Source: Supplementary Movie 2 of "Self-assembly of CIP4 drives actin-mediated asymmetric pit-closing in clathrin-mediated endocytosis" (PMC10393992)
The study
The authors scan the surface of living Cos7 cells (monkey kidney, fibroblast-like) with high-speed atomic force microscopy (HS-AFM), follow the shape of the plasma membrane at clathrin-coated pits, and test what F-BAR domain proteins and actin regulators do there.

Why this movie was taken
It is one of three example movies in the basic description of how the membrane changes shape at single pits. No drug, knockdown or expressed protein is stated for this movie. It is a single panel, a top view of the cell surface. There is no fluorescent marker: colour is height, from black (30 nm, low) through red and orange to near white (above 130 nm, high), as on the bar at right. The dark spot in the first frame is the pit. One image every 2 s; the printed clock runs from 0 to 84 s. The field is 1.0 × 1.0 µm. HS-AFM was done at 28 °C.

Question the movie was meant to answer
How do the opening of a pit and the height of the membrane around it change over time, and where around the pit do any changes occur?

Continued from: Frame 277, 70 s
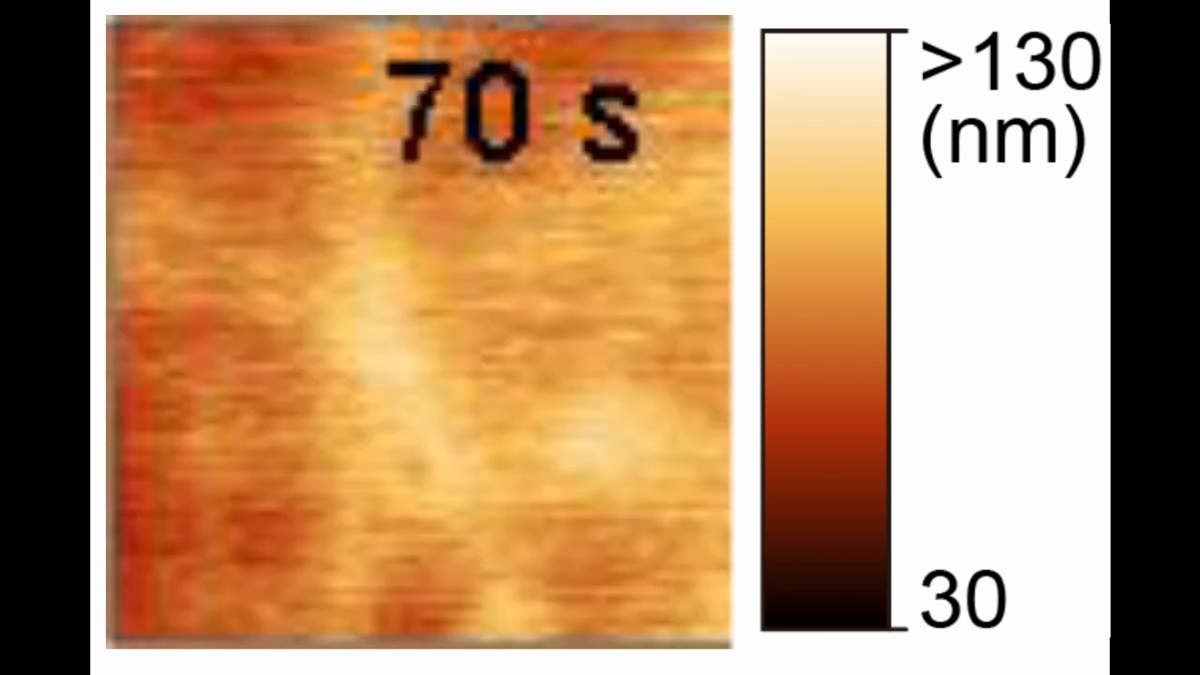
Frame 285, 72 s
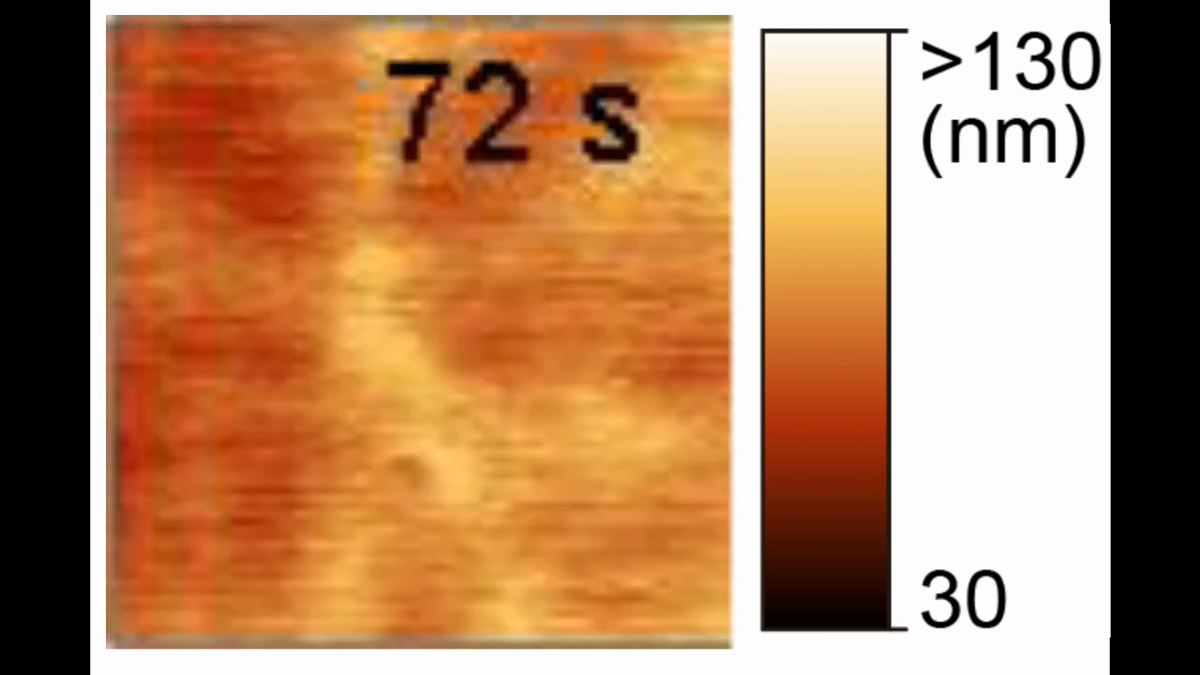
The opening widens again as the membrane that hid it subsides, so the near-disappearance at 70 s was temporary cover or squeezing, not sealing. A dimple about 50 nm across but only some 12 nm deep lies beside the lower end of the newer ridge arm, with a raised rim on the side facing the original flank, about 10 nm higher than the rim opposite. The newer arm falls from about 110 to 100 nm, the original-flank peak drops similarly, and the membrane between them sinks by about 13 nm. The whole field drops by some 8 nm, so a height offset may contribute, but it could not by itself deepen a local hole.

This repeats the 66-68 s sequence: raised membrane nearly hides the opening, and its fall reveals it. A persistent narrow neck, intermittently pressed or covered by cortical actin, probably fits better than a fading post-scission dent, though the opening is now shallower than at 68 s and a small new pit remains possible. Scission is still not shown.

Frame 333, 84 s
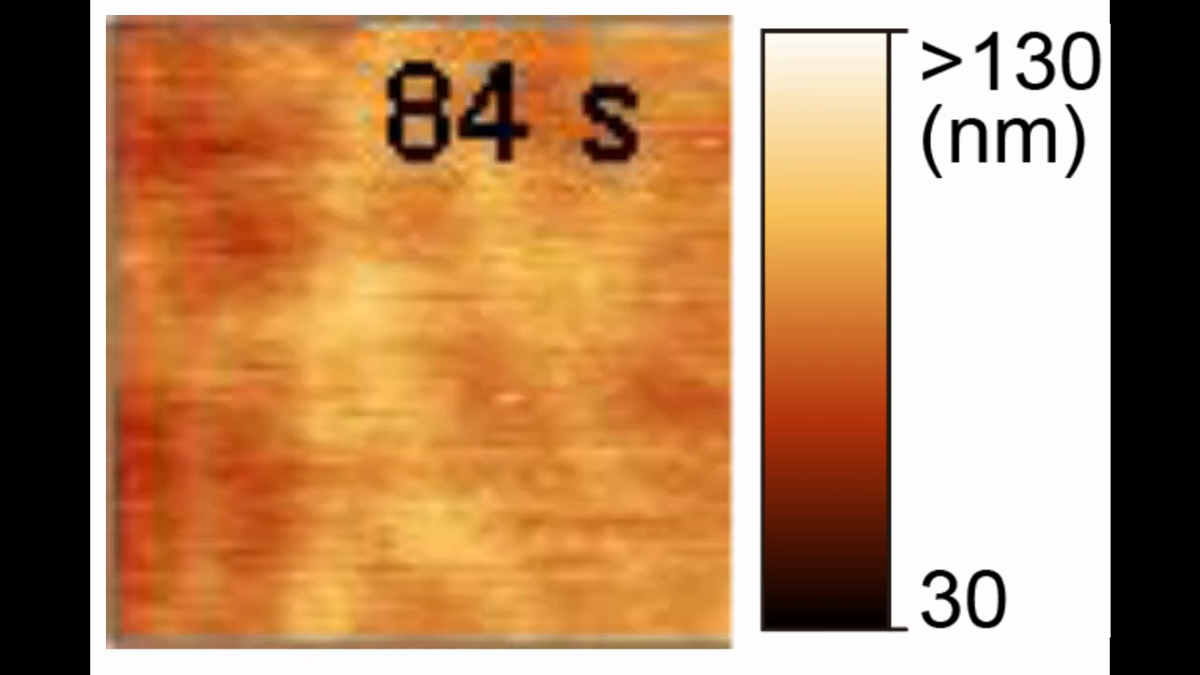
The remaining opening now seals and stays shut to the end of the movie. By 74 s the dimple has faded to the level of ordinary surface roughness, as the rim on the original-flank side thickens toward it. At 76 s a compact peak near 110 nm stands within about 30-50 nm of its former centre. The site itself has changed from a dent to a rise some 15 nm above the membrane around it, and the membrane is raised on every side of it. This peak subsides over 80-84 s to roughly 95-100 nm, yet no hole returns. That passes the test set at 70 s, since the earlier losses at 66 and 70 s each reversed within one scan.

The final push is thus small and nearly centred on the opening, with no single flank sweeping over it. A last burst of branched actin may have squeezed the neck shut alongside dynamin, but neither is visible, and a post-scission dent or a small new pit flattening out could look similar. Lasting surface closure is shown for about 10 s; scission is not.

Afterward the two ridge arms blur and the membrane between them rises, probably as the cortex relaxes toward an even surface.

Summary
A clathrin coat bends the plasma membrane inward into a pit. From other work, F-BAR proteins and N-WASP recruit branched actin around it, and dynamin cuts the neck. The tip feels only the outer surface, so this movie shows the mouth and its surroundings, not these proteins.

The pit stays open from 0 to 42 s. Its mouth is roughly 150 nm wide, wavers with brief whole-field shifts at 18 and 30 s, then narrows steadily from about 145 nm at 36 s to 120 nm at 42 s. Meanwhile raised membrane on one flank extends toward the pit. At 44 s the membrane at the rim lifts on all sides and the mouth shrinks to about 100 nm; by 46-50 s only a trace is left. An opening about 40-55 nm wide returns at 52 s and persists inside an even collar of raised membrane, becoming faint at 66 and 70 s. It is lost by 74 s, a small peak covers its site at 76 s, and the surface stays closed to 84 s. Scission is not shown.

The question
The movie answers this mostly. The mouth stays wide for about 36 s, narrows slowly, then almost closes between 42 and 46 s. The closing lift is nearly symmetric: between 42 and 44 s the rim rises by about 14-19 nm on every flank. It comes on top of an older slope, because one side was already about 10-20 nm higher, and that slope steepens at 46-50 s as the low side sinks. The late opening likewise has a collar of similar height all round (62 s), and the last peak lies nearly over its site (76 s). This agrees with the authors, who present the pit as an example of symmetric closing; in their companion movie of asymmetric closing, one rim rises by about 25-30 nm while the opposite rim does not rise. What stays open is whether the lift causes closure, whether actin drives it, and when the vesicle separates. One pit cannot show how typical this is.

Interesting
First, closure looks two-step: near-closure by 46-50 s, then a small opening for over 20 s. Two-step closing is known in Cos7 cells, and dynamin depletion prolongs its small-aperture stage [PMC5953504], so a narrow neck awaiting scission is a reasonable guess; a leftover dent or a new pit is also possible. I am moderately confident of the sequence, less of its meaning. HS-AFM with fluorescent clathrin and dynamin, plus a test of whether pit contents remain accessible to external pH, could separate these.

Second, the raised flank extends toward the pit before the even lift. In human stem cells N-WASP and Arp2/3 gather on one side of pits [PMC9217951], so a one-sided start is conceivable, but an unrelated ruffle might meet the pit by chance. My confidence is low; aligned recordings of many pits, with labelled actin or Arp2/3 inhibition, would test it.

Third, the late opening probably belongs to the original pit. It lies more than 100 nm from where the pit was at 20 s, but the whole surface drifts in the same direction; after allowing for that, the opening is only about 35-45 nm from the pit's own site, inside the former mouth. My confidence is moderate, because the drift estimate is rough and a new pit could form at the same spot; tracking the coat would decide.

